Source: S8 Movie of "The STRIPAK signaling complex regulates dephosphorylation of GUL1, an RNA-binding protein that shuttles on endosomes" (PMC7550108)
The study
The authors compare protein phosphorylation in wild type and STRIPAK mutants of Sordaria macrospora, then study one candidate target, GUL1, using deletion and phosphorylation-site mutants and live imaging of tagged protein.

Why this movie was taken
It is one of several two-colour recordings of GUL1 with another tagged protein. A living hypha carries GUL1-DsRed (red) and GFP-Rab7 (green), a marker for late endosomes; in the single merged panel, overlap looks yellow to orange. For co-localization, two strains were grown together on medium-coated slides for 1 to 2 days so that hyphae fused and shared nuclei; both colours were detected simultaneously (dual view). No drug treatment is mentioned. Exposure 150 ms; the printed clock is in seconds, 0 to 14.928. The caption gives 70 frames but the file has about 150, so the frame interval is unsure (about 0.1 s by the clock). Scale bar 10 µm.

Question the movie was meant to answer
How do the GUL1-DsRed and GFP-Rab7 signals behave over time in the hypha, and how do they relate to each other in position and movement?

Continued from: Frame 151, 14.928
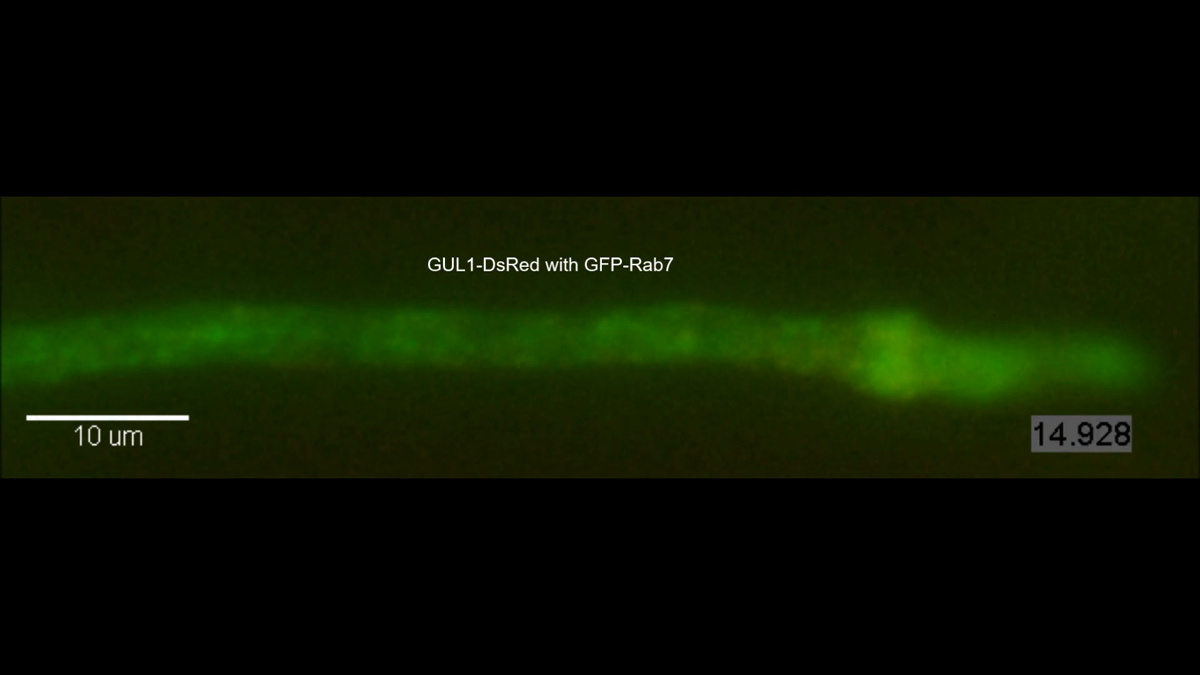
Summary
The hypha is a tubular cell whose RNA-binding protein GUL1 forms small particles, while Rab7 marks late endosomes. In related fungi, motors carry RNA-binding proteins on early endosomes along microtubules. Here, GUL1 particles shuttled along the hypha in both directions from the start, typically at 2 to 3 µm per second by the clock, with runs of 3 to 14 µm broken by pauses. A GUL1 particle at the mid-hypha edge paused until about 2.0 s; a row then formed on that cortex, and its brightest particle ran about 6 µm away from the swelling between 2.5 and 5.6 s, which emptied the site. Later runs crossed mid-hypha at 6 to 9 s and 8.6 to 12.2 s. Most Rab7 compartments kept their places for 15 s, including a compact spot far from the swelling. A few Rab7 compartments moved at 1.4 to 2 µm per second without clear GUL1. GUL1 stayed enriched where the long hypha meets the swelling. Net GUL1 signal fell steadily to about a third, probably through DsRed bleaching.

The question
The movie answers largely, with one reservation. In behaviour, GUL1 moves as shuttling particles, whereas Rab7 marks mainly static compartments, as Rab7 does in Ustilago hyphae (PMC5415202). In position, they overlap incompletely: both are strong in the swelling, where thickness and blur make overlap weak evidence, but compact Rab7 spots lack GUL1 and GUL1 crowds beside the swelling where Rab7 is comparatively weak. In movement, a faint Rab7-channel signal does ride on the GUL1 particles, which could be read as co-transport. It stayed a nearly fixed fraction of GUL1, just under half, while DsRed bleached, as leaked signal would and an independent GFP label would not. Most GUL1 shuttling is therefore not shown to use Rab7 endosomes, though a small true Rab7 share cannot be excluded. In the matching recording with Rab5, an early-endosome marker, many GUL1 particles share tracks with Rab5 and the ratio of the two varies widely. Speeds are uncertain because the stated 150 ms exposure exceeds the 0.1 s clock step.

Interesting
1. GUL1 stays concentrated beside the swelling for 15 s while particles run elsewhere. The zone might retain mRNA–protein particles near a fusion site or branch base. I am fairly sure of the enrichment, unsure of its cause. Photobleaching this zone, imaging mRNA and staining septa and nuclei would test retention and identify the site.

2. GUL1 runs in both directions, pauses at cortical sites and then moves off. I am confident of the directed runs, moderately so that microtubules are the track: in this paper's benomyl recording long GUL1 runs are no longer evident. Labelled microtubules with single-colour controls for signal leak, and a Rab5 marker in the same cell, would show what carries GUL1.

3. A few Rab7 compartments travel several micrometres toward the swelling, more slowly than GUL1 and without it. They may be maturing late endosomes or vacuolar elements on the same tracks. I am fairly confident of the movement, not of its purpose or of a fixed direction. Longer recordings with a vacuolar dye, before and after microtubule depolymerisation, would test this.

